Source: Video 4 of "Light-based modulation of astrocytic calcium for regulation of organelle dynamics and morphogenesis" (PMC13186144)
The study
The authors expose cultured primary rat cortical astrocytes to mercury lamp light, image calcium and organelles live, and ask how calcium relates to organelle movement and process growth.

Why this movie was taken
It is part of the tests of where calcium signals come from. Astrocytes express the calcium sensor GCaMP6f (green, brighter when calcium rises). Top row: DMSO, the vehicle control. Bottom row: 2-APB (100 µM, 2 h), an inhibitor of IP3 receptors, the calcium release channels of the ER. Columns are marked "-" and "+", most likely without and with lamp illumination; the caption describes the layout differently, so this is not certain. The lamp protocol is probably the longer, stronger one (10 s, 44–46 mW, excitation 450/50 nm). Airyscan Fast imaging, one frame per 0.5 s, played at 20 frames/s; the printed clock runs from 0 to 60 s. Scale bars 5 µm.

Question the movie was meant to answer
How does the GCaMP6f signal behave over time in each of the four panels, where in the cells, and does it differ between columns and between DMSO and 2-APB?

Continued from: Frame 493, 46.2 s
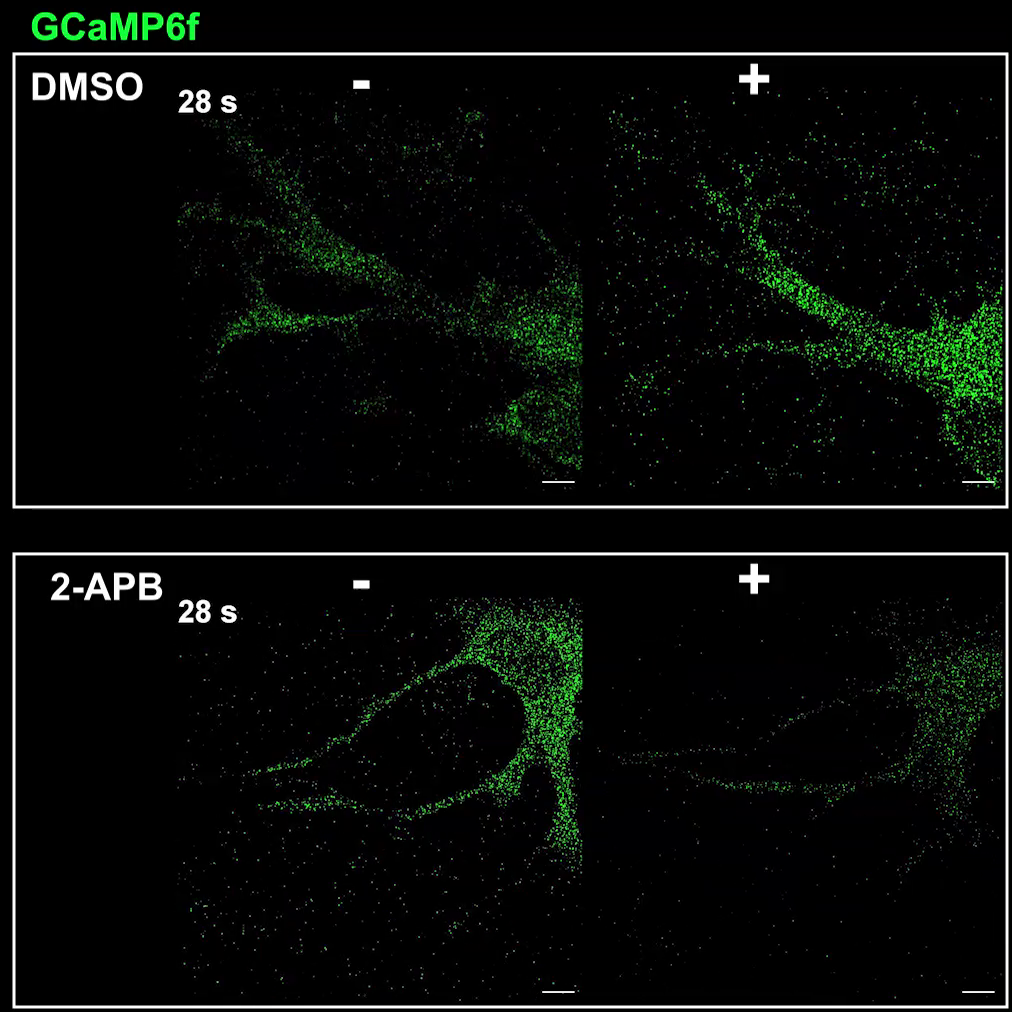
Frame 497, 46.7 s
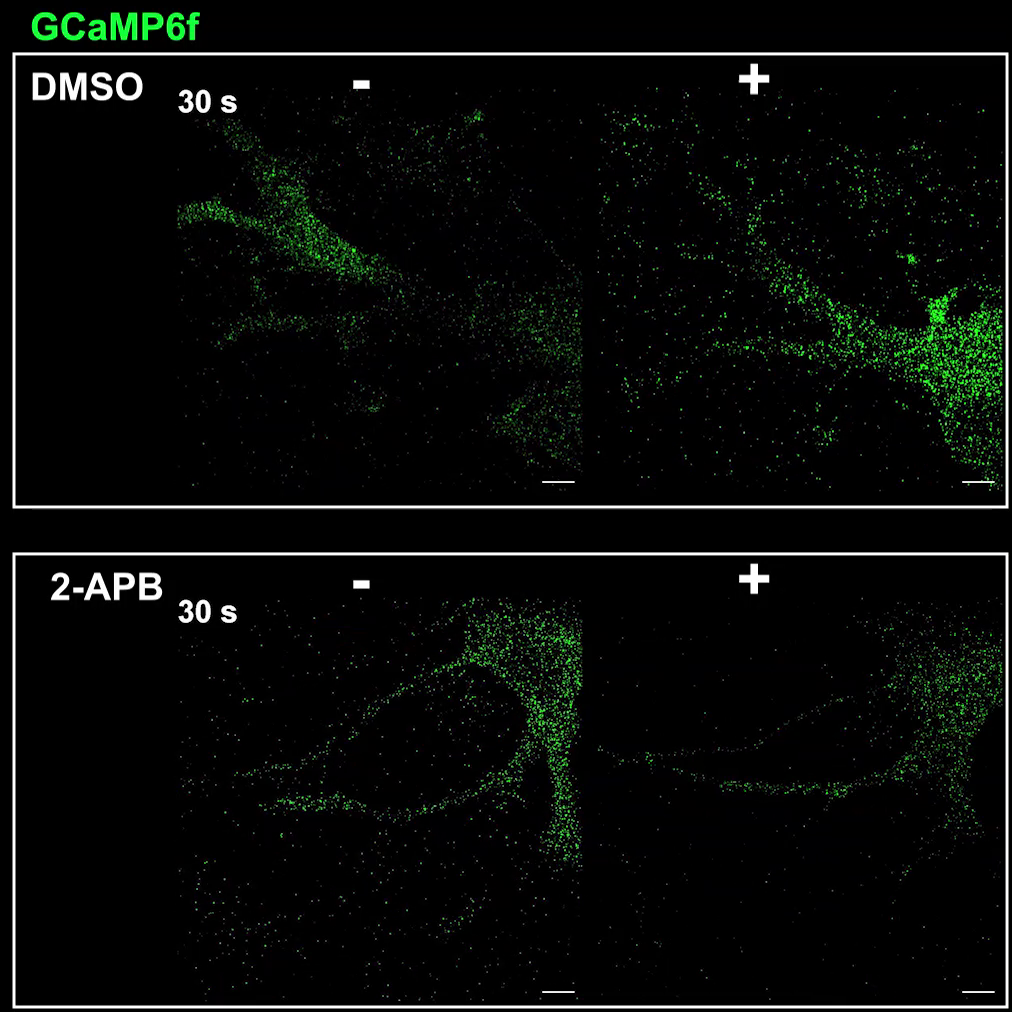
The DMSO "−" astrocyte sends its somatic calcium rise outward into the processes. The front left the soma at about 27 s, crossed the narrow trunk by 28 s, and now fills the base of the upper process at 29 s and its distal part and adjoining branch by 30 s, while the soma and lower lobe approach rest and the side branch fades. That is roughly 45 µm in 3 s, about 14 µm/s, and the signal is as strong far out as at the trunk, so regenerative release is likelier than diffusion. The processes can therefore be recruited by the soma as well as fire before it, as they did at 10 s. The trunk stays comparatively dim throughout, perhaps because it holds less releasable store or sensor.

In DMSO "+", the upper process dims before the soma, as after the first wave; the larger soma probably clears calcium more slowly or releases it longer. A protrusion at the soma edge flares at 30 s, after the somatic rise. If it is the one that fired before the first somatic rise, it is more likely a local source than a necessary trigger.

The 2-APB "−" soma and processes keep fading gradually, as the DMSO "+" soma does, so this pace needs no drug effect on clearance. 2-APB "+" stays low.

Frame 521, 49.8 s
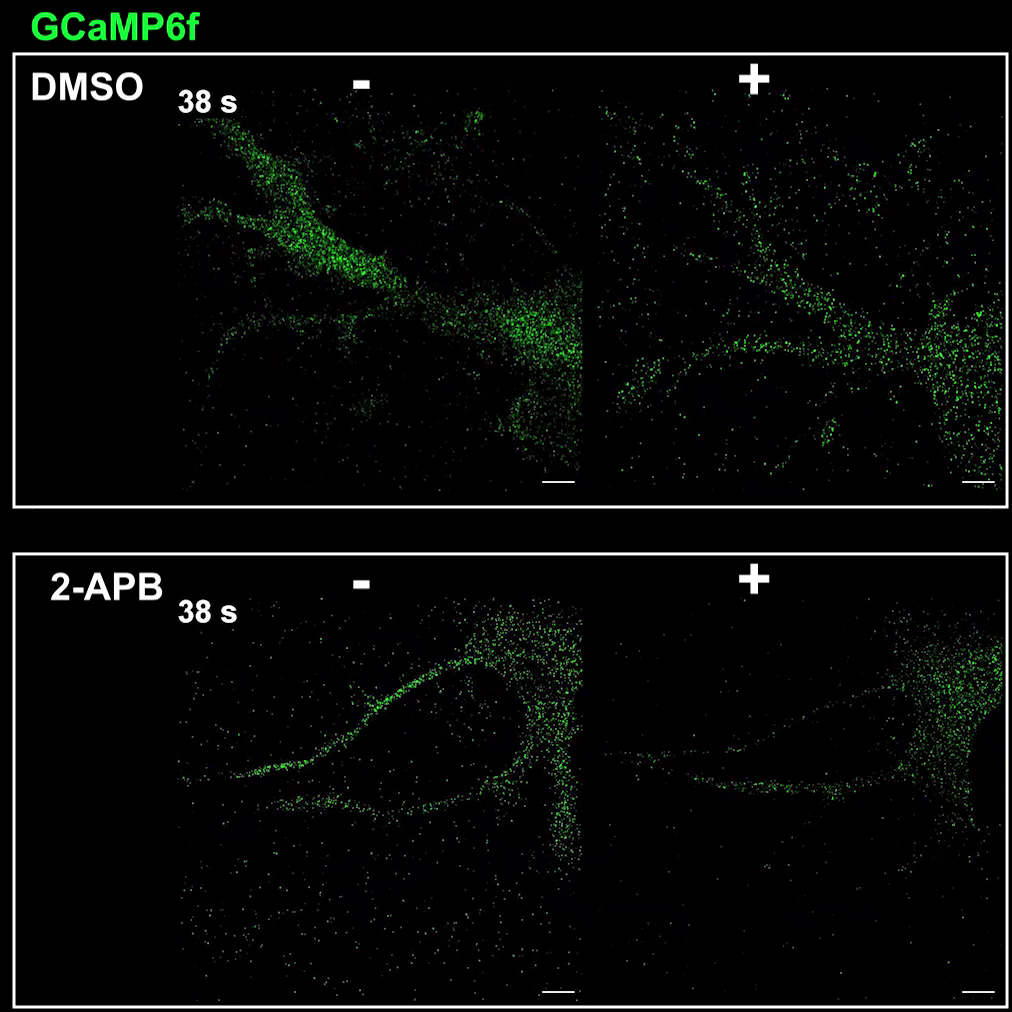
The DMSO "−" astrocyte starts another response in which processes and soma are active together. Its side branch fires alone at 34 s and fades over 2 s. GCaMP6f then rises in the lower part of the upper process between 36 and 37 s and extends into its distal arm by 38 s, when the soma jumps to bright as well. The narrow stretch between them stays dimmer, so the soma may have its own source or have been reached through the trunk within a second. Somatic rises at about 14, 27 and 38 s suggest a recovery time of 11–13 s. The lower lobe has only begun to rise, lagging the soma this time.

In DMSO "+", the soma declines while a soma-edge protrusion flares at 36 s and the side branch fires midway along its length at about 37 s; neither recruits the soma.

The 2-APB "−" soma has faded over about 10 s. Its upper process, briefly active distally at 34 s, lights along most of its length at 38 s without a somatic surge, so local signalling recovers before the whole cell responds. The 2-APB "+" soma is at most slightly brighter.

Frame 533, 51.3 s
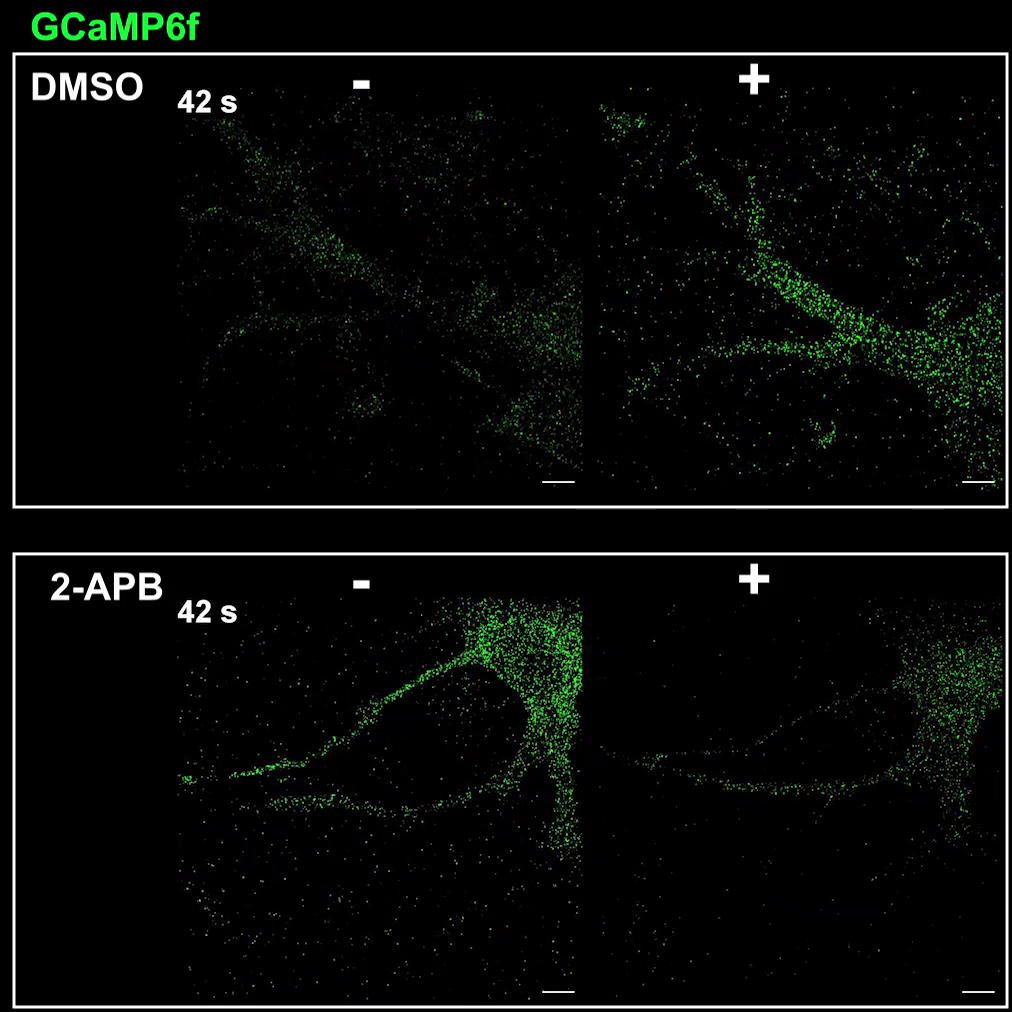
The 2-APB "−" astrocyte fires a second somatic calcium rise, about 17 s after the first and in a similar order. The upper process fades by 40 s, then GCaMP6f rises at its junction with the soma by 41 s and through the soma by 42 s, with the process bright again. The surge is smaller than the first, about threefold against more than fourfold, so stores may not have fully refilled. The repeated process-then-soma order strengthens the idea that process calcium helps trigger somatic release, probably by sensitising a store, although the gap of a few seconds would also allow an independent somatic source.

The DMSO "+" astrocyte launches a third process event, about 18 s after the second. Tip, distal branches and upper process all light by 40 s within one sampled step, as in the second event and unlike the slow first wave; the signal reaches the trunk weakly by 42 s, when the soma begins to brighten.

In DMSO "−", the side branch flares near 39 s and the soma and processes clear by 42 s. The lower lobe joins this response 1–2 s late, which fits delayed spread into thin cytoplasm around a nucleus or a separate cell. 2-APB "+" stays essentially unchanged.

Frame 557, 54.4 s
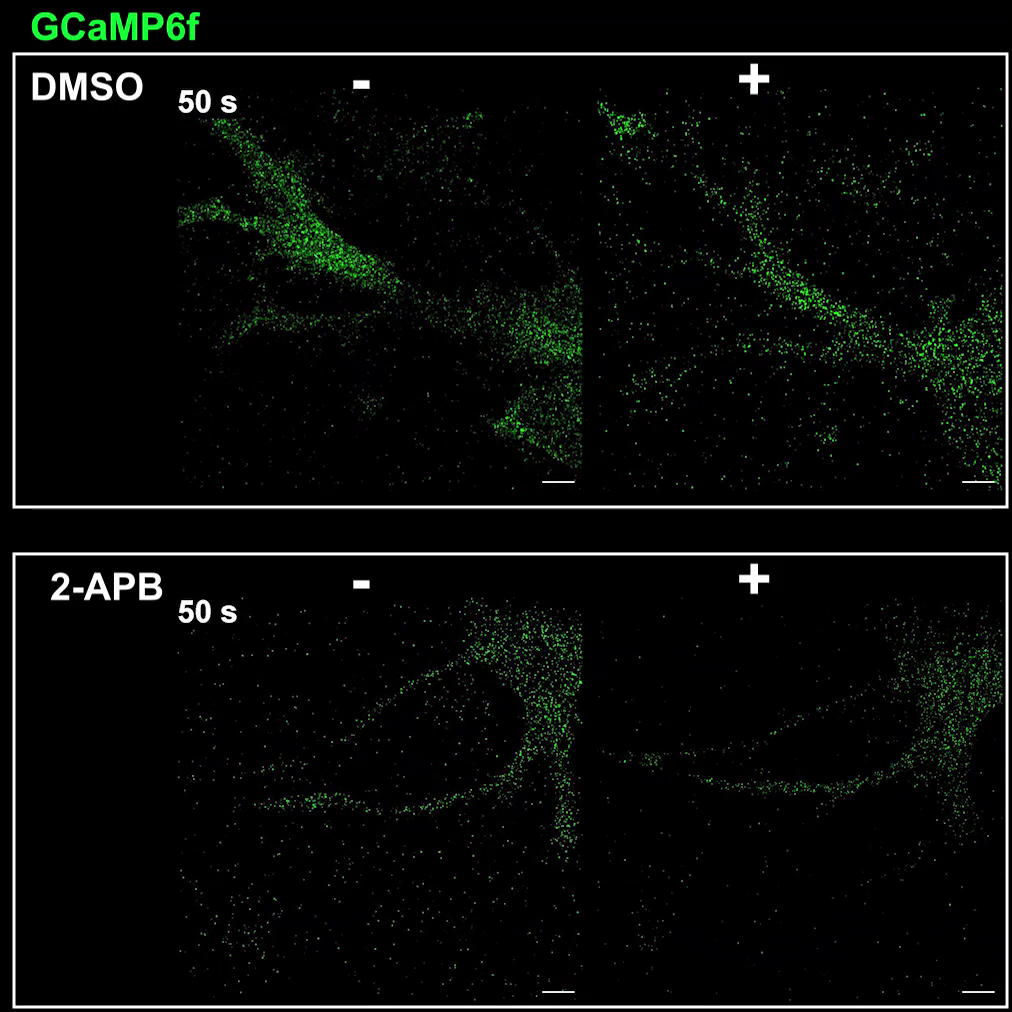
The DMSO "−" astrocyte fires its fourth combined response since the clock started, about 12 s after the third, supporting the 11–13 s recovery time. GCaMP6f stays low until 46 s, builds in the upper processes from 47 s and becomes intense there by 50 s. The soma starts rising between 48 and 49 s and the lower lobe is clearly bright by 50 s. This order runs from process to soma, the reverse of the 27–30 s wave, but the soma climbs slowly and less far than before. The stretch between soma and upper process remains weaker, so separate sources sharing a common drive, perhaps raised IP3, are also possible. Soma-edge protrusions flare at 43 and 47 s; the first recruited nothing, so such flares are not sufficient triggers.

In DMSO "+", the third event lifts the soma slowly and only about twofold by 46 s, against more than threefold the first two times, then fades; the far tip flares alone at 48–50 s. Somatic peaks near 11, 29 and 46 s are about 18 s apart.

The 2-APB "−" soma and upper process fade over about 8 s, much as after the first surge, so clearance has not visibly worsened. 2-APB "+" remains without a surge.

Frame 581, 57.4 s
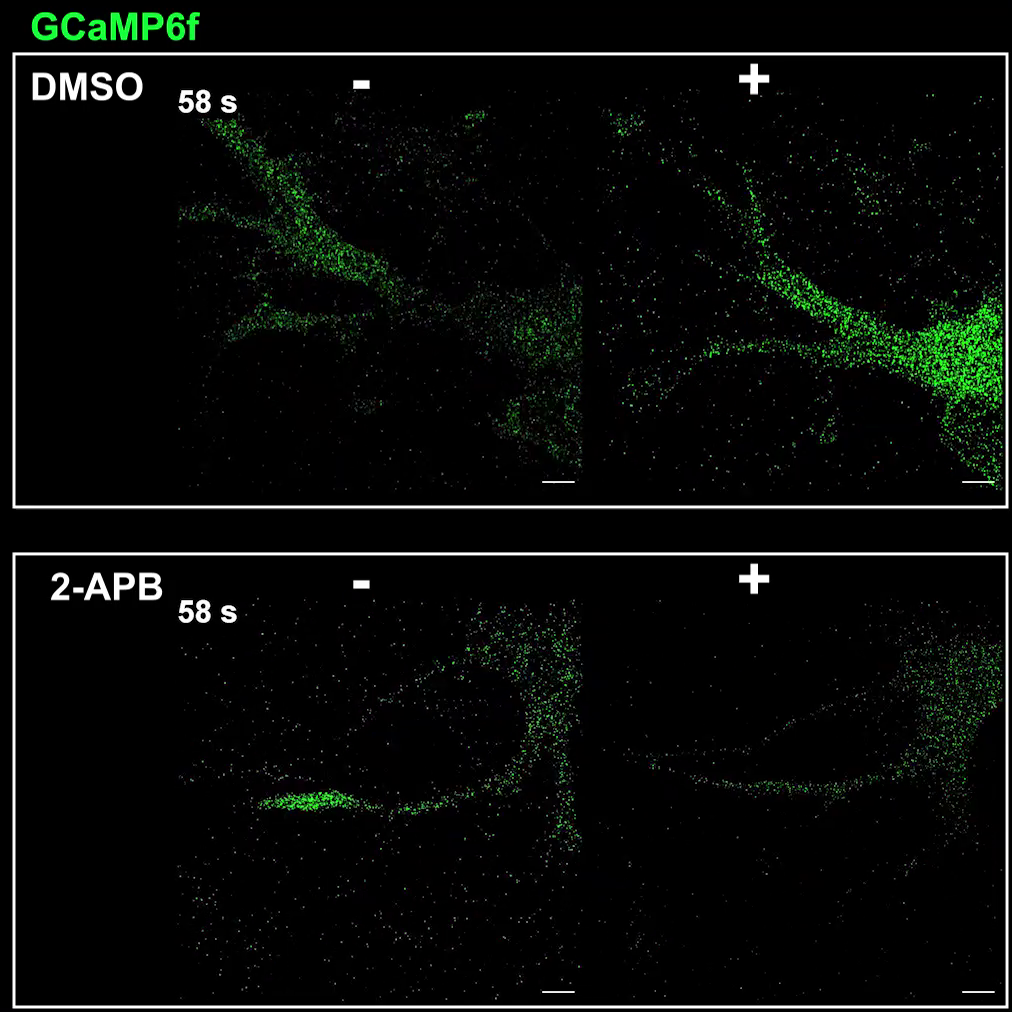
The DMSO "+" astrocyte fires its fourth and strongest somatic rise, only about 12 s after the third, so the earlier spacing of about 18 s is not fixed. Its side branch flares first, at 54–55 s. GCaMP6f then rises in the lower upper process and trunk at 56 s, as a soma-edge protrusion flashes, and the soma surges by 58 s, again weaker in its lower part. The far tip stays dim, so the response does not need a distal wave. The side branch also preceded the 28 s rise; it may help trigger the trunk, or simply reach threshold sooner as IP3 rises. The shorter interval could mean stronger drive or faster receptor recovery, and the weak third rise may have left more calcium in the store.

In DMSO "−", processes collapse between 51 and 52 s, the side branch flares at 54 s, and the upper process refires from 56 s, distally first, with the soma just beginning to rise at 58 s.

The 2-APB "−" swollen end fires alone at 58 s, a local release or entry that does not recruit the soma. 2-APB "+" stays essentially unchanged.

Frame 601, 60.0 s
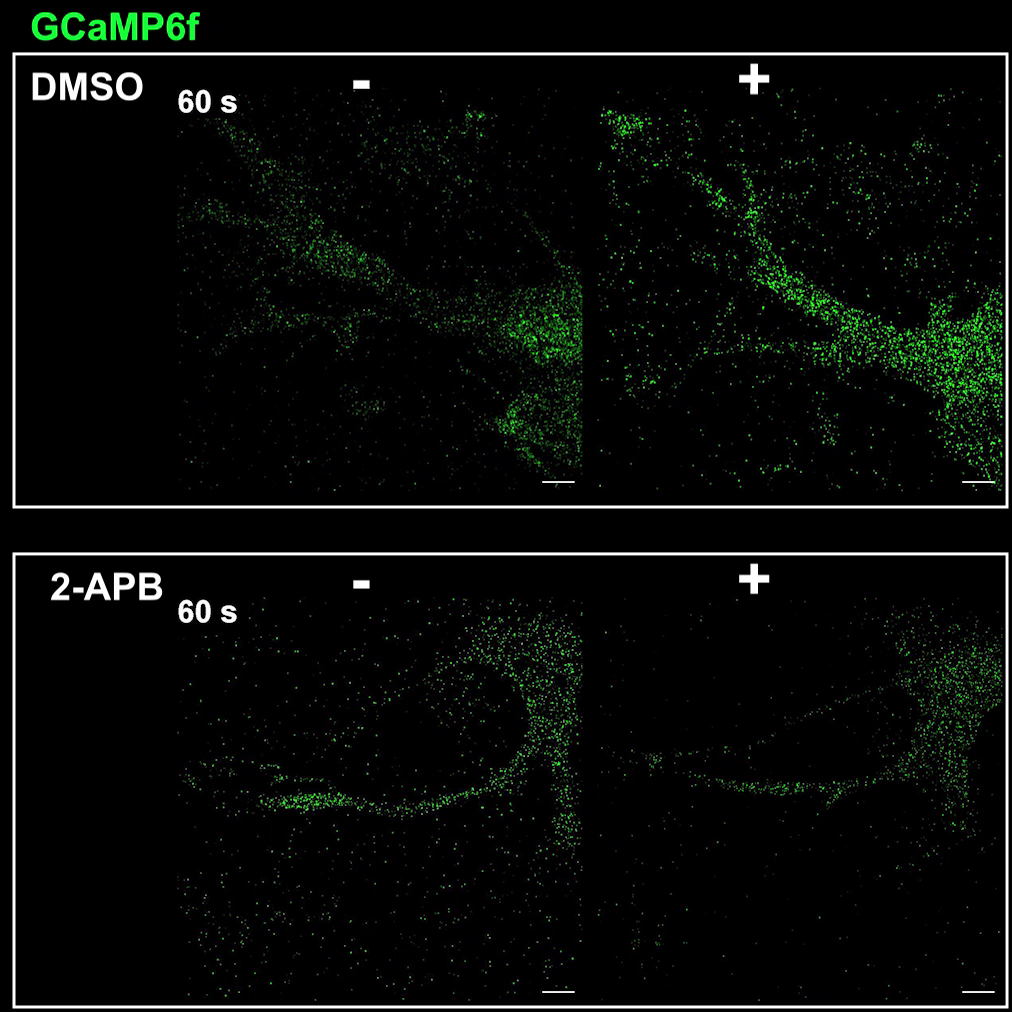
The astrocytes end Part II still active. The DMSO "+" soma stays bright through 59 s, then dims sharply by 60 s, so release has probably shut off; its far tip brightens at 60 s, the start of another tip event that the recording cuts off. In DMSO "−", the upper processes fade as calcium moves inward and the soma fires a fifth surge, about three- to fourfold at 59 s and at least as strong as its fourth, with the lower lobe joining. In 2-APB "−", calcium extends from the swollen end along the lower process by 59 s and fades without a somatic surge. The clock then stays at 60 s because the last image is held.

Over the minute, the DMSO soma surged five times in "−", besides the rise already under way at 0 s, and four times in "+"; the other soma surged twice in 2-APB "−" and not at all in 2-APB "+". If "−/+" means before and after treatment, vehicle leaves the lamp-induced global response in place and 2-APB removes it together with the process transients, leaving one slow somatic swell. That fits IP3 receptor dependence, but each condition rests on one cell and 2-APB has other targets.

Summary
Astrocytes keep cytosolic calcium low by pumping. ER channels can release it locally, and each release may recruit neighbouring stores. In Part I, titled resting calcium (movie 0–24 s), GCaMP6f rose mainly in separate processes: DMSO branches at clock 4 s ("+") and at 24 and 42 s ("−"), and much larger events in 2-APB "−" at 5–20, 27–53 and 45–60 s. The largest began at a daughter-branch tip, ran to its junction in 2 s and then ignited the whole parent process. 2-APB "+" showed only slow somatic drifts.

In Part II, titled "Lamp-induced Global Ca²⁺" (movie 35–60 s), activity often became nearly cell-wide. The DMSO "+" cell sent a process wave inward at about 8–9 µm/s, reaching the soma by 10 s, with further surges near 28, 46 (weak) and 58 s. The DMSO "−" cell was already active at 0 s and its soma surged near 14, 27, 38, 50 and 59 s; the 27 s surge spread outward into the processes at about 14 µm/s. The 2-APB "−" soma surged at 25 and 42 s, the first surge also sending a wave outward. The 2-APB "+" soma rose only gradually (10–15 s), then faded. Repeated firing and recovery suggest regenerative store release, receptor inactivation and refilling by pumps.

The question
Largely answered for these cells. Each row is one cell, and the title cards put the lamp between Part I (resting) and Part II (lamp), so "−/+" most likely means before and after treatment, as the caption of companion Video 3 says for the same layout. DMSO then changes little: branch events at rest and repeated somatic surges under lamp occur in both columns (movie 39.3, 40.6, 46.2, 54.4 s). 2-APB changes much. At rest, tissue raised more than 2.5-fold peaks at about 320 µm² before and about 10 µm² after; under lamp it peaks at about 400 and 40 µm², with two surges before (44.9, 51.3 s) and none after. The "−" activity is therefore not drug resistance, and the result supports IP3 receptor involvement in both local and global signals. Companion Video 5 agrees: under the global protocol the field brightens up to 1.9-fold over its median in control astrocytes and 1.1-fold in IP3 receptor knockouts. Limits: one cell per treatment, lamp timing not shown, and 2-APB also affects SERCA, store-operated entry and TRP channels (PMC7767506).

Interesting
1. Process domains fire independently of the soma. The DMSO "−" side branch flares at 2, 5, 8, 13 and 17 s, while its soma surges less often. It may hold its own fast-recovering store or entry site. The timing difference is clear; the source is uncertain. Remove extracellular calcium, or image ER calcium in the branch.

2. Surges take different routes in one cell. The first DMSO "+" surge follows an inward wave, but its later process events light some 50 µm at once; the DMSO "−" cell spreads outward at 27–30 s and inward at 47–50 and 56–59 s. This could reflect several initiation sites under a shared IP3 rise, or out-of-field input. The routes are clear, the cause is not. Image whole cells and uncage IP3 in either soma or process.

3. 2-APB "+" keeps slow somatic rises without a wave, twice at rest (about 1.4-fold) and once under lamp (under twofold, peak 14–15 s, gone by 30 s). Weak residual release, entry or slowed clearance could explain them. The rises are fairly clear, their cause is not. Repeat in IP3 receptor knockout cells, with entry blocked, and measure clearance.

